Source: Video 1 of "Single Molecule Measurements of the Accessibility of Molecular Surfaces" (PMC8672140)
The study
The authors combine single-molecule fluorescence imaging with a soluble quencher, tryptophan, to ask how exposed a rhodamine-B label is on individual molecules. The setting is cell-free: labelled molecules attached to a supported lipid bilayer (POPC:POPG:cholesterol 1:1:1) on a coverslip, or held in a spin-coated PVA film. The samples are a rhodamine-labelled lipid (rh-B PE), a peptide carrying three rhodamines, and N-terminally labelled human amylin (hIAPP).

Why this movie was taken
It appears to be an example of the raw single-molecule recordings. The file has no descriptive caption, so which sample it shows, and whether 5 mM tryptophan is present, is unsure. Greyscale is rhodamine-B fluorescence, excited at 543 nm on a home-built objective TIRF microscope and recorded with an EMCCD camera under continuous illumination. Single panel. The paper gives 90 ms per frame, but no clock is printed and the file seems to contain repeated frames. Scale bar 5 µm.

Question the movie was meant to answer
How do the number, brightness and position of individual fluorescent spots behave over time under continuous illumination?

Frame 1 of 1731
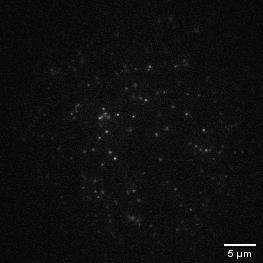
Individual rhodamine-B labels are fluorescing at a thin, cell-free surface, sparsely enough that most can be followed singly. Depending on the sample, the label sits on a lipid headgroup, a triple-labelled peptide or the N-terminus of amylin, held on an anionic supported bilayer or in a PVA film; this frame cannot say which. Each excited rhodamine normally returns to its ground state by emitting light. Tryptophan can probably short-circuit that by donating an electron, but only at near contact, so dimming of a molecule by dissolved tryptophan reports how exposed its label is to water. Continuous excitation also destroys dyes irreversibly: a single dye should go dark in one step, whereas a molecule with several should descend through several levels.

At the start about ninety labels can be detected, several dozen of them bright, as compact spots about 0.35 µm across at half height, as expected for point emitters near the diffraction limit. Their brightness differs severalfold, which could reflect dye number, orientation, quenching or uneven illumination, since the spots fade toward the field's edge. Left of centre, several emitters crowd together, either by chance or as an aggregate. Most spots look round rather than smeared, suggesting little movement within one exposure, but mobility and bleaching need later frames.

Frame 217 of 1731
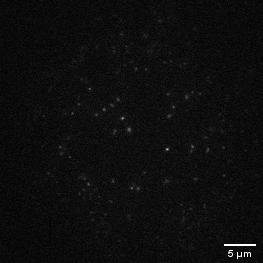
Two populations share the surface: labels held at fixed sites, which go dark one after another, and labels that wander between them. About 70% of the bright starting labels are still in place nine frames on, some 40% after 48 frames, and only about 15% at the end. Several held ones fall from full brightness to background between neighbouring samples without moving first, as expected if each carries one dye that bleaches in a single step, although abrupt escape or unbinding would look alike. The wanderers light surface that was dark, so the support is probably a fluid bilayer rather than a PVA film, with the held molecules caught at defects or on the glass.

The crowd left of centre mostly goes dark member by member within about 40 frames, while one label beside it persists. That suggests neighbours held close by chance rather than one stable aggregate.

Two emitters of the right-hand row hold throughout, while one between them is lost. A bright emitter, absent midway, appears right of centre and holds its position.

Fewer labels are bright at the end, consistent with bleaching outpacing replacement. Nothing yet separates tryptophan quenching from bleaching.

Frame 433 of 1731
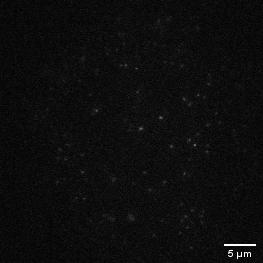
Two populations now separate more clearly: about 25 sites, many of them dim, stay occupied for most of the interval, while other labels keep relocating between them. The middle of the field is nearly empty partway through, yet by the end two bright emitters occupy it. Lateral diffusion in a fluid bilayer is the likeliest source, although blinking recovery or landing from solution could also supply them.

The bright right-hand emitter and a dim one below centre keep their places throughout, the dim one at a steady low level. Another, upper left of centre, holds its site at full brightness for most of the interval, then goes dark in one step, with a label lit about 1 µm away at the end; it could have bleached beside an unrelated molecule or escaped. The right-hand emitter briefly looks streaked, perhaps from motion or a passing neighbour.

The bright label right of centre that had been holding its position is lost early, falling at once from full brightness to near background. Such losses fit one dye per molecule. Fewer bright labels remain overall, consistent with continued photobleaching; tryptophan's contribution is unresolved.

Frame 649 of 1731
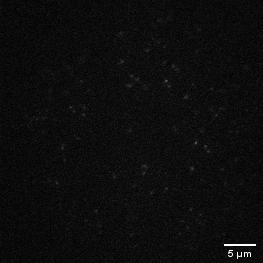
A held label abruptly brightens while mobile labels come and go around it. The emitter below centre stays at its dim level until about frame 475, then becomes roughly two and a half times brighter by the next sample, without shifting its position. A second label may have lodged at the site, or one dye may have been reoriented or released from quenching. It keeps the high level until late, then falls back close to the old one at about frames 640-649 while a mobile label passes within about 1-1.5 µm, and ends dim. Return to much the same low level suggests switching between two states, or a second label leaving, rather than steady bleaching.

Both bright central emitters are gone from their sites early. Others light up nearby and move on quickly, as expected for molecules diffusing through a fluid bilayer. By the end, no label in the centre matches their brightness, and several faint, slightly smeared patches lie above centre, probably mobile molecules spreading their light during one exposure.

The persistent right-hand emitter and two dimmer neighbours stay throughout. The first ends about 0.4 µm from where it began without its neighbours making the same shift, so it may be loosely confined rather than immobile. Tryptophan's role remains undetermined.

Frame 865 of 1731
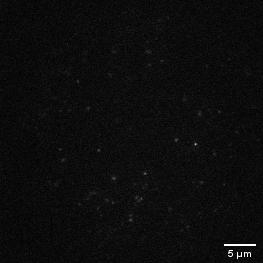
Mobile labels keep exchanging across the surface while the trapped set slowly shrinks. Bright rhodamines appear in the centre during the middle of the interval, but none is lit there at the end. Faint labels that lay above centre have also given way to a scatter below it, as expected for diffusion in a fluid bilayer.

The right-hand emitter creeps only about 0.3 µm, so it is held loosely rather than rigidly. Over the same period it brightens gradually to nearly double, while the emitter below centre stays near one level, so its own orientation, depth or quenching is probably changing. Its upper neighbour is gone early and does not return; the lower one persists until near the end, then its site goes dark in one step. These losses fit photobleaching, but a mobile label lies about 1 µm from the lower site just afterwards, so escape from the trap is possible.

The emitter below centre recovers from its dim state to its former bright level and holds its site, so that dimming was reversible or its site was refilled. Bright labels are no scarcer than at the interval's start, so arrivals or recovery probably offset bleaching for now. None of this isolates tryptophan's effect.

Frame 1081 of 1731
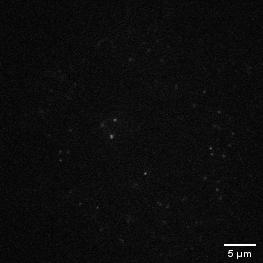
The trapped population loses its most conspicuous member in a single step, while a neighbouring trap is refilled. The long-lived right-hand emitter holds full brightness until about frame 931, is at background by the next sample, and does not return. That is what bleaching of one dye should look like, although escape within three frames cannot be excluded.

Just beside it, a mobile label wanders around the recently vacated lower site, lodges within about 0.3 µm of it by frame 886 and stays for roughly 110 frames. The site, more than the particular molecule, therefore seems to do the holding, probably a bilayer defect. Farther right and higher, a dim trapped label goes dark near frame 955 and one relights in the same place near 1039, through either a long dark state or another refilling. The emitter below centre keeps its site and level throughout, once the field-wide dips that begin late are allowed for.

The scatter below centre thins. From about frame 985 an unusually bright label can be followed sample by sample as it wanders from left of centre into the centre and back, in steps of about 0.8 µm per three frames. It is probably one molecule diffusing in the bilayer, perhaps carrying extra dyes. Bright labels elsewhere decline only slightly.

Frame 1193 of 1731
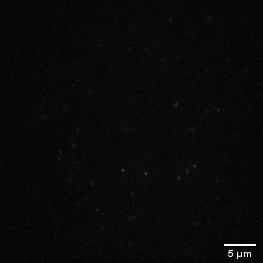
Lateral exchange continues while two trapped labels persist, and the unusually bright wanderer is followed to its disappearance. Left of centre it moves mostly 0.5-1 µm between samples three frames apart and stays within a patch about 3 µm wide until about frame 1144. It is still bright there, but by 1150 no label of that brightness is lit nearby. It sometimes looks doubled or elongated, probably from movement within an exposure or a passing second molecule. Its abrupt loss fits bleaching, though a fast excursion is possible; nothing shows it being captured.

The emitter below centre stays at its site throughout but drops to less than half its brightness at about frames 1144-1147, while a mobile label lies about 1 µm away, then recovers. The wanderer remains bright at the first of these samples, so this dip belongs to the emitter and is not shared. It repeats the earlier reversible switching.

The upper-right label stays within about 0.4 µm, strengthening the case for a second trap. The background also darkens in some samples, including the last, through shared excitation or display changes. The weaker final frame therefore does not by itself show further bleaching, nor does it reveal tryptophan's effect.

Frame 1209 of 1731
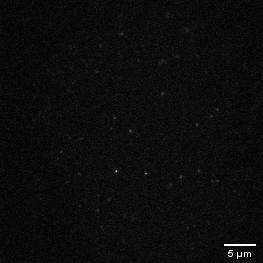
One mobile label appears to become caught on the surface. Left of the trapped emitter below centre, a label wanders about 0.4-1 µm between early sampled positions, looking faint and then smeared. It then settles about 1 µm from its start and stays within roughly 0.1 µm for the last three samples, as a compact spot. Probably it met a bilayer defect or exposed glass, although replacement by another molecule cannot be excluded.

The label also ends brighter than the emitter below centre, having begun slightly dimmer. Shared illumination cannot explain that reversal. Holding still concentrates its light into one spot, and a changed dye orientation or reduced quenching could add to it.

The trapped emitter below centre and the upper-right label persist, and dim labels at lower left and farther left also keep their sites, so the bound set is larger than the two I counted. Everything dims together midway and then recovers, supporting shared excitation or display changes rather than bleaching. Other labels keep exchanging through the bilayer; tryptophan's effect remains untested.

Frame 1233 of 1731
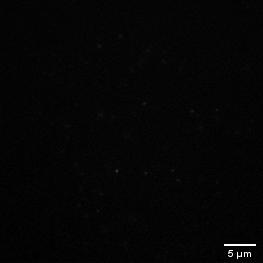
The recently caught label stays caught. Left of the trapped emitter below centre, it holds within about 0.2 µm at every sampled moment, which supports stable capture at a bilayer defect or exposed glass. Its brightness lead is not steady: the two nearly match midway, then it pulls ahead again by the end. Shared excitation cannot produce that, so blinking, reorientation or changing quenching probably acts on each dye separately.

The bound set is again larger than I counted, because two dim labels near the top reappear close to the same places at most samples, as do the upper-right and lower-left ones.

Just right of the trapped pair, two labels appear midway. If the upper is one molecule, it drifts only about 0.3-0.5 µm between samples, while the lower covers up to 1.5 µm and sometimes looks streaked. Mobility in the bilayer therefore probably varies locally or between molecules.

Background and labels dim together by the end, so the emptier view is not evidence of bleaching.

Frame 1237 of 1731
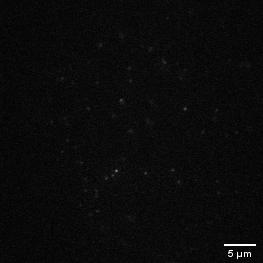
The bound labels hold their sites while mobile ones continue to move between them. The caught label left of the emitter below centre, that emitter, the upper-right label and the lower-left one all reappear within about 0.1 µm, and the two near the top within about 0.3 µm. The whole field brightens together, confirming that the emptier previous view was not bleaching.

Two dim labels now lie about 1 and 2 µm from the caught label. They are probably passing through the bilayer, and nothing shows them being captured.

The right-hand pair has slowed: the upper label barely shifts and the lower moves about 0.3 µm, so the lower's earlier long excursions were not a constant property. It may be entering a slower patch, or this may just be a short random step.

Elsewhere, the central label's site goes dark, and a label to its right reappears brighter about 1 µm away. If that is one molecule, such a step within at most about 0.4 s fits ordinary lipid-like diffusion. Tryptophan's effect remains untested.

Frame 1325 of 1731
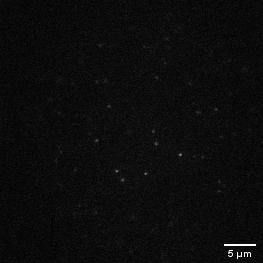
Capture by the surface is seen again, so the trapped set gains members while mobile labels pass by. To the right of the trapped emitter below centre, a dim label moving about 1 µm per sample at frames 1279-1285 shortens its steps to about 0.3 µm, brightens, and by 1300 is fixed within about 0.1-0.2 µm at about three times its earlier brightness. A diffusing molecule has probably lodged at a bilayer defect; its visible approach makes landing from solution less likely. Its light gathers into one compact spot as it stops, which may explain much of the brightening.

A label higher up lingers within about 2 µm for much of the interval, then moves off by more than 1 µm near the end, so that patch empties by movement rather than bleaching.

The caught label, the emitter below centre and the upper-right label persist. Two dim labels at lower right, about 1.5 µm apart, also recur in place and probably mark further traps. The dim pair near the caught label left quickly, and the slowed right-hand pair has gone too, so their slowness was probably not capture.

The caught label outshines the emitter in most samples and only matches it at the end. Tryptophan's role remains untested.

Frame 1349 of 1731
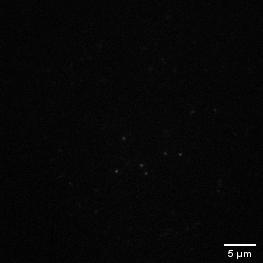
Two mobile labels meet and then part between the trapped molecules, so their contact is probably a chance encounter in the bilayer rather than lasting association. Between the caught label and the emitter below centre, two spots about 1.6 µm apart close to 1.2 µm, then overlap as a doubled shape and briefly as one elongated spot. Afterwards one lies about 1.2 µm to the right, with fainter labels left behind. Their identities are uncertain through the overlap, and nothing shows binding.

The newly captured right-hand label stays within about 0.1 µm throughout, strengthening the evidence for a trap. The caught label, emitter below centre and upper-right label also hold, and the caught label regains its brightness lead.

If one molecule is responsible, another label drifts about 4 µm in steps of 1-2 µm before moving under 0.4 µm per sample at the end. It may have entered a slower patch, or this may be random stepping. The final dimming is field-wide, so it does not indicate bleaching.

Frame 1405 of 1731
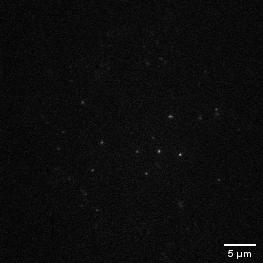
The trapped set loses one prominent member while another stays firmly held. The caught label left of the emitter below centre holds full brightness until about frame 1354 and is at background by the next sample, never to return, while the emitter remains. That abrupt loss fits one-step bleaching, but escape from the trap, or unbinding into solution, is possible.

The right-hand captured label stays within about 0.1 µm and, from about frame 1369, brightens by roughly a quarter to become the brightest spot, even in the dimmer samples, so a change in its own dye is likely. A fainter, often smeared label, if one molecule, comes within about 0.6 µm of it and moves off again, ending over 3 µm away. An occupied trap evidently need not catch a label passing that close.

The wanderer I thought might have entered a slower patch resumes steps of up to about 1.5 µm per sample, so its pause was probably random stepping. Many dim labels show at the end as the whole field brightens, which is not recovery from bleaching.

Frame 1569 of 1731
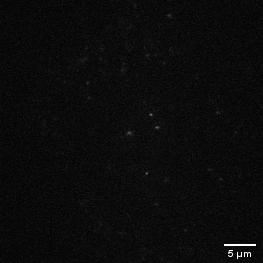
The trap to the right loses its label by way of a dark spell, while the much older emitter below centre remains held. The right-hand label stays within about 0.2 µm and bright until about frame 1546, then drops almost to background by the next sample with no intermediate level. It stays dark for about three samples, relights once at the same site and at nearly full brightness near frame 1558, then is dark for the rest of the interval. Field-wide dimming cannot account for this, since the emitter stays lit. A blink followed by one-step bleaching of one dye fits best; escape, or replacement by another molecule for one sample, is less likely but not excluded.

Near frame 1440 the emitter brightens by about a third and keeps that level, so by late in the interval it comes close to the right-hand label, having been much fainter early on. It also drops for one sample near 1501 and recovers, which adds to the evidence for reversible changes in its own dye. The upper-right label and one at lower right recur throughout, so those traps also persist.

Mobile labels keep exchanging; three relatively bright ones occupy the centre at the end, one broad and one elongated, probably from movement during exposure. Tryptophan's effect remains untested.

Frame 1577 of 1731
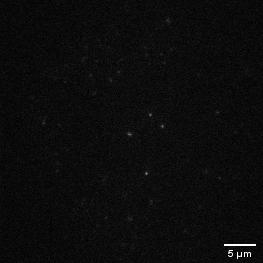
Three neighbouring labels in the centre behave differently, suggesting that mobility varies between molecules or over very short distances in the bilayer. The upper one stays within about 0.1 µm and compact, so it is probably trapped, at least briefly. If each nearby spot is one molecule, the right-hand one moves about 0.4 µm per sample in the same direction, roughly 0.8 µm in all. The left one shifts a similar amount, then returns close to its start, changing from broad to vertically and then horizontally elongated. That supports movement during exposure, although a two-molecule overlap remains possible.

The emitter below centre holds its site and ends at least as bright as the central labels, having been dimmer than the upper two midway. The field-wide dip cannot explain that change in ranking, so its own dye probably still fluctuates. The upper-right and lower-right traps stay occupied, while no bright label reappears to the right of the emitter, so that trap's loss has not reversed. Dim labels elsewhere keep exchanging.

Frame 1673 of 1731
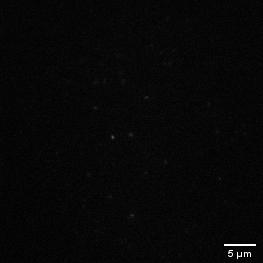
Two mobile labels keep close company in the centre for much of the interval before parting, and the oldest trapped emitter nearly goes dark. The upper central label I took to be trapped has no match at its site one sample later, so any capture was brief. Two labels then stay roughly 0.6-2.6 µm apart for about 60 frames, joined midway by one or two others, before the bright central labels separate to nearly 4 µm near frame 1639. A single chance encounter should end sooner if both diffuse freely, so they may share a slow patch or attract weakly. Their identities are uncertain where spots merge, and no fixed bound pair is seen.

One central label then holds within about 0.3 µm for two samples, but its site is dark at the end.

The emitter below centre keeps its site and is often the brightest, then falls in one step to about a quarter, near its original dim level, at about frames 1669-1672. The field dims then too, but a label left of centre stays clearly brighter, so the loss is specific to this dye. Earlier recoveries mean bleaching cannot be assumed. The lower-right trap stays occupied; the upper-right label fades to about half, then its site goes dark near frame 1666, beyond what the dimming explains.

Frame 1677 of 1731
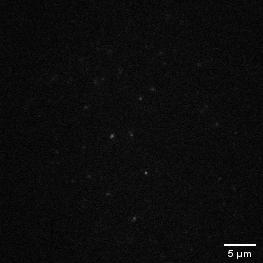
The oldest trapped rhodamine recovers, so its near-disappearance was reversible rather than bleaching. The emitter below centre brightens at the same site by the first later sample, then rivals the brightest central label, which had clearly outshone it. The whole field lifts too, but that cannot explain the change in ranking. Its dye probably left a dark or quenched state, or reoriented; replacement at the site is less likely over so few frames.

Mobile labels keep moving around it. The left central label shifts about 0.9 µm toward its neighbour, then returns close to its start, if it is one molecule. That neighbour stays within about 0.2 µm but changes shape, so it may be briefly held or overlapping another label. Another label farther left moves about 1.5 µm in the same direction over two samples, while one well below centre creeps only about 0.6 µm.

The lower-right trap stays occupied. Whether tryptophan contributes to the emitter's dark spells remains untested.

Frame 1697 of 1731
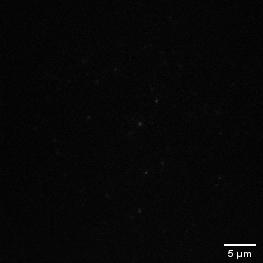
Mobile and held labels still share the surface, and one mobile label now shows sustained slow movement. The label well below centre creeps about 1.5 µm overall, advancing at most about 0.7 µm per sample, while the bright central label, if one molecule, alternates between shifts under 0.6 µm and steps of about 3-4 µm. Slow motion over this many samples is harder to dismiss as chance. It probably reflects hindered local bilayer, or stronger attachment of that molecule.

The central pair becomes a single bright spot, later broad and then compact. Overlap is possible, but one label going dark fits equally well, so binding is not shown.

The long-lived emitter below centre stays lit throughout, without another dark spell, and the lower-right trap remains occupied. A faint label lingers about 1.8 µm from the emitter, then moves to nearly 3 µm without being captured. The closing dimness is field-wide, so it is not evidence of bleaching; tryptophan's role remains untested.

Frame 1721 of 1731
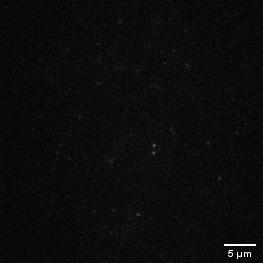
The longest-held rhodamine disappears from its trap, while mobile labels keep wandering and meeting. The emitter below centre is still lit at the first later sample, then its site stays dark at every subsequent one. Two of those samples are brighter across the field and the lower-right trap is visible throughout, so shared dimming cannot explain it. One-step bleaching is plausible, but this dye has recovered before, and escape or unbinding is also possible.

If each is one molecule, the central label and the faint one that had lingered near the emitter converge. From about 4.6 µm apart they close to 3 µm, with a third label briefly between, then to 0.7 µm, before a pair lies about 1.2 µm apart. This looks like another chance encounter in fluid bilayer, with no sign of binding.

The slow label well below centre stays within about 0.2 µm over the last three samples, so it may be lodging, though its elongated final shape leaves local motion or overlap possible. Tryptophan's role remains untested.

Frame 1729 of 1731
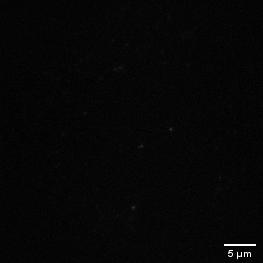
Hindrance in the bilayer looks transient: one label appears to be caught while another slips free. Right of the central pair, a faint smeared label becomes bright and compact by the next sample, then stays within about 0.4 µm. A mobile molecule probably lodged at a defect, although a different molecule could have lit up there.

The slow label well below centre resumes creeping, ending about 1.3 µm away, so my suggestion that it was lodging was premature. The central pair gives way to one elongated spot about 2 µm away; one label may have bleached, blinked or wandered off, or the two may overlap.

A compact label lights once below the pair and is gone at later samples, so a brief recovery of the lost emitter cannot be ruled out. A dim elongated patch above centre and the lower-right label keep their places. The field darkens overall, so the sparse ending does not measure bleaching, and the recording alone cannot reveal tryptophan's effect.

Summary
Rhodamine-labelled molecules on a thin surface, probably a fluid supported bilayer, fall into two populations: labels held at fixed sites, which go dark one by one, and labels that diffuse between them. About ninety are detected at frame 1, some two thirds of them held; only about 15% of the bright starting labels are still in place at frame 217 (nominally 20 s at 90 ms per frame; less if frames are repeated). A right-hand emitter stays bright until about frame 931 (84 s) and is dark by the next sample. An emitter below centre is dim from the start, brightens about 2.5-fold near 475 (43 s), dips reversibly several times, most recently at 1669-1672, and is lost just after 1702 (153 s). Mobile labels lodge near 886, 1204 and 1297, and the latter two disappear near 1355 and, after a blink, 1558. One unusually bright label wanders from about 985 to 1144. Held sites fall to roughly a dozen or fewer by the end. Field-wide dimming, frequent after about 970, exaggerates the sparse ending at 1729.

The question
The movie answers largely. Number: detected labels fall from about 95 at frame 1 to about 40 at 1081 and 25 at 1577, mainly through loss of held labels; the handful of bright ones at 1729 is confounded by dimming. Brightness: most bright held labels vanish from a full level to background between samples three frames apart (931-934, 1354-1357, 1702-1705), as expected for one dye bleaching, though escape can look alike; some instead switch reversibly or change level (475-478, 1669-1675). No clear staircase of three levels was seen. Position: held labels stay within about 0.1-0.4 µm over short spans, some creeping further, while mobile ones typically step 0.5-1 µm or more per three frames. The share of bright labels still in place at the next sample falls from about three quarters early to about a third late. Sample identity and tryptophan's effect are not answered, since no comparison is shown.

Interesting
1. The emitter below centre switches at one site between a low level and one or more high levels: up at 475-478, briefly down at 640-649, 1144-1147 and 1669-1672. Its dye may reorient or be quenched, or a second label may join and leave; mobile labels are close by in the first two dips but not obviously in the last. I am confident of the switching, not the cause. Single-site traces with and without tryptophan, polarised excitation and altered oxygen would help separate these.

2. Mobility is uneven and traps are reusable. A label lodges at 886 within 0.3 µm of a site vacated at 859, so the place seems to hold molecules. The bright wanderer's mean squared displacement grows about linearly, giving roughly 0.6 µm²/s at the nominal frame time, more if frames are repeated; a lipid dye in another supported bilayer moved at 2-3 µm²/s, with immobile molecules alongside (PMC4704007). Confidence is moderate. Comparing labelled lipid with peptide on fresh bilayers would distinguish place from molecule.

3. Labels held near the centre at the start last about 70 frames (median), against roughly 270-360 farther out. Stronger central excitation, with mobile labels replenished from outside, could produce this; confidence is moderate, since only about ten central sites were counted. Varying laser power, mapping the beam and adding dark pauses would test it, with solution exchange checking for landing.

